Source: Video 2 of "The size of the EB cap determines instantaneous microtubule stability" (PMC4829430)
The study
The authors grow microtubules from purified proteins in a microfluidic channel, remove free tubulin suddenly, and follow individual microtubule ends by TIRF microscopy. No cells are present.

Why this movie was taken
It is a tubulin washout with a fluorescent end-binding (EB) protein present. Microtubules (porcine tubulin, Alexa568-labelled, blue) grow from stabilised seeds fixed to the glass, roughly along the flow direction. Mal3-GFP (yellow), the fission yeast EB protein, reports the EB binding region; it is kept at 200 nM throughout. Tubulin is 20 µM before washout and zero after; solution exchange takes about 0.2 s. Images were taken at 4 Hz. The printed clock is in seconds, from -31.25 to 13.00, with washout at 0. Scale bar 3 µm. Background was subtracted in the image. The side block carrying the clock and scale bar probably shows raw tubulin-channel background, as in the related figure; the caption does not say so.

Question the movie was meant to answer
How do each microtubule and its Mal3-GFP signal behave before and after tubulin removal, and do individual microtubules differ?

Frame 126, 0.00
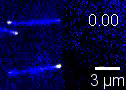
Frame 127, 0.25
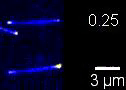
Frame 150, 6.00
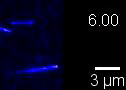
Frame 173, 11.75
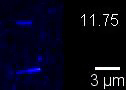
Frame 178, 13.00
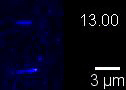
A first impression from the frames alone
The last Mal3 speckles and the retreating tip spot sit on lattice at least 40 s old, so they are hard to explain as remnants of the recent cap. Seen: after about 9 s the lower tip has retreated behind where it stood at the first frame (-31.25). Lattice lost after that already existed when the movie began. Mal3 speckles still lie along it, and from about 11 s a spot sits on the tip and moves back with it. Known: EB sites normally mature within seconds, and in this movie the dense cap loses half its Mal3 in about 2 s. Inference: my earlier reading, patches of late-maturing lattice, would need sites living more than ten times longer than the cap. Other options are stable GTP-like islands or repaired defects, weak Mal3 binding to GDP lattice that accumulates where peeling is slow, or Mal3 held by the shrinking end itself. The last would be unusual, since EB1 foci were absent from depolymerising ends in other work (PMC2761489).

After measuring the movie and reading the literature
Mal3 spot follows one shrinking microtubule end
On one of three shrinking plus ends in this movie, a faint spot of the growing-end marker Mal3 moved back with the end for about two seconds through lattice older than the movie; left-over recent cap sites at that place cannot explain it, but what holds it there is untested.

What cannot be tested here comes first. There is no raw Mal3-GFP, no second Mal3 movie, no dose series and no single-molecule record, so the cause of the signal is inference. The clear moving spot was found on one of three shrinking plus ends.

Growing microtubules carry a cap of young tubulin to which Mal3 binds strongly. After tubulin removal the cap matures, Mal3 fades and the microtubule shrinks. The first reader noticed Mal3 on an end that had retreated into lattice present when the movie began. That age argument holds. The lower tip starts at x=49.7 px, passes back inside that point at 8.5 s and is about 1.5 um further in by 12.75 s, with under one pixel of drift. At a maturation rate of 0.16 per second, almost no recent cap sites should remain there.

Two signals were lumped together. The speckles are best read as weak, exchanging binding to old lattice, which the paper measures and shows. Their pattern is lost within half a second, whereas known stationary features persist. However, simulated weak fixed sites would look the same as the data at the shortest lag, so only strong fixed sites are excluded.

The spot on the lower end is different. From 10.75 s it outshines the remaining lattice in 10 of 10 frames, but only 5 of 14 before, and I chose that boundary after looking. It moves at 422 nm/s, two pixels behind the fitted edge, as the tip retreats at about 400. None of 331 same-speed lines through earlier lattice reaches its brightness, and moving the onset between 9 and 11.5 s leaves it above that null. Part of the contrast comes from dimmer lattice behind it.

The other ends do not give a clear repeat. The upper end shows a weak excess in 8 of 14 frames. The left end shows none in 7 frames, and its later spot is a patch already in place that did not brighten when the tip arrived. That is what meeting fixed sites looks like, and it lowers my confidence.

In the passages read the paper does not discuss this. Its plots contain related signal: mean end Mal3 stays above lattice two seconds after catastrophe, and one example trace stays high during retreat. Published EB1 work saw no bright foci on depolymerising ends; Kar9 bodies containing an EB follow shrinking ends in yeast. What remains new is one discrete spot travelling with one end. I put Mal3 truly held at that end at about 45%, and a wider behaviour at 25%. Tip-aligned raw GFP from the paper's 139 microtubules would settle it.

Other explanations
Recent cap sites left in place: lattice at least 42 s old and maturation 0.16 /s leave about 0.1% of sites (inference from a single-exponential). <3%. Cap molecules carried back with the end are not excluded, but no tip excess was found at 7.25-10.5 s.

Fixed GTP-like islands, repaired defects or regions of higher affinity met in turn by the tip: for, the left patch shows unchanged brightness on tip arrival, and weak fixed sites on the lower lattice pass my memory test undetected. Against on the lower end: passage values at x=38-42 exceed earlier means and the spot moves steadily. 20%. Nucleotide state untested.

Chance lattice binding, compression (block motion carrying a bright patch) or display threshold: same-speed lines never reached it (0 of 331, overlapping lines), but only raw GFP can decide. 25%.

Slow peeling: speeds 337, 278, then 397 nm/s; the spot occurs in the fastest of these intervals. 5%. 

Mal3 oligomer or aggregate riding the end: not separable here; counted inside the 45% for end-held Mal3.

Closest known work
Nearest: PMC4829430 (source, opened): same experiment; plots end Mal3 past catastrophe and above mean lattice. Left as new: only that on one end the signal forms a discrete spot moving with the tip through lattice at least 42 s old.
PMC2761489 (passages read): EB1, 50 nM; bright foci NOT seen at depolymerising ends. Opposite, with another EB and lower concentration.
PMC3368265 (passages read): Mal3 comet decays before catastrophe; low-affinity Mal3 on GDP lattice. Accounts for speckles, not the moving spot.
PMC6742484 (passages read): EB1 prefers disrupted lattice; signal at the GMPCPP/GDP transition can persist through shortening, at a fixed place.
PMC10883673 (one passage read): edge binding is fast, yet simulated EB1 detaches from shortening ends.
PMC9859758 (passages read): Kar9-Bim1-Bik1 bodies follow growing and shrinking ends in yeast; same kind of behaviour, but Kar9-dependent and in cells.
PMC9859754 (opened; abstract): Mal3 with Tea2 and Tip1; nothing found on shrinking ends.
PMC7018511 and PMC7617936, passages read: no matching EB spot on shrinking ends found.
PMC3260198, PMC13229199 (abstracts only): islands or repair sites, fixed in place.

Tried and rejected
The left end as a repeat: rejected, because a patch was already there and did not brighten when the tip arrived. My first speckle-memory test subtracted the mean profile, which removes fixed sites by design; replaced by raw correlation with positive controls, which excludes only strong fixed sites. First upper-microtubule axis was wrong and was refitted. Failed tip fits at 0-1.25 s not used. Mal3 dip at 6.5-7.0 s rejected as biology. Drift rejected. Slowed peeling rejected as trigger. Upper minus-end spot set aside: its own cap may explain it. Video 1 has no Mal3. Searches for EBs or herded proteins on shrinking ends gave no direct precedent.

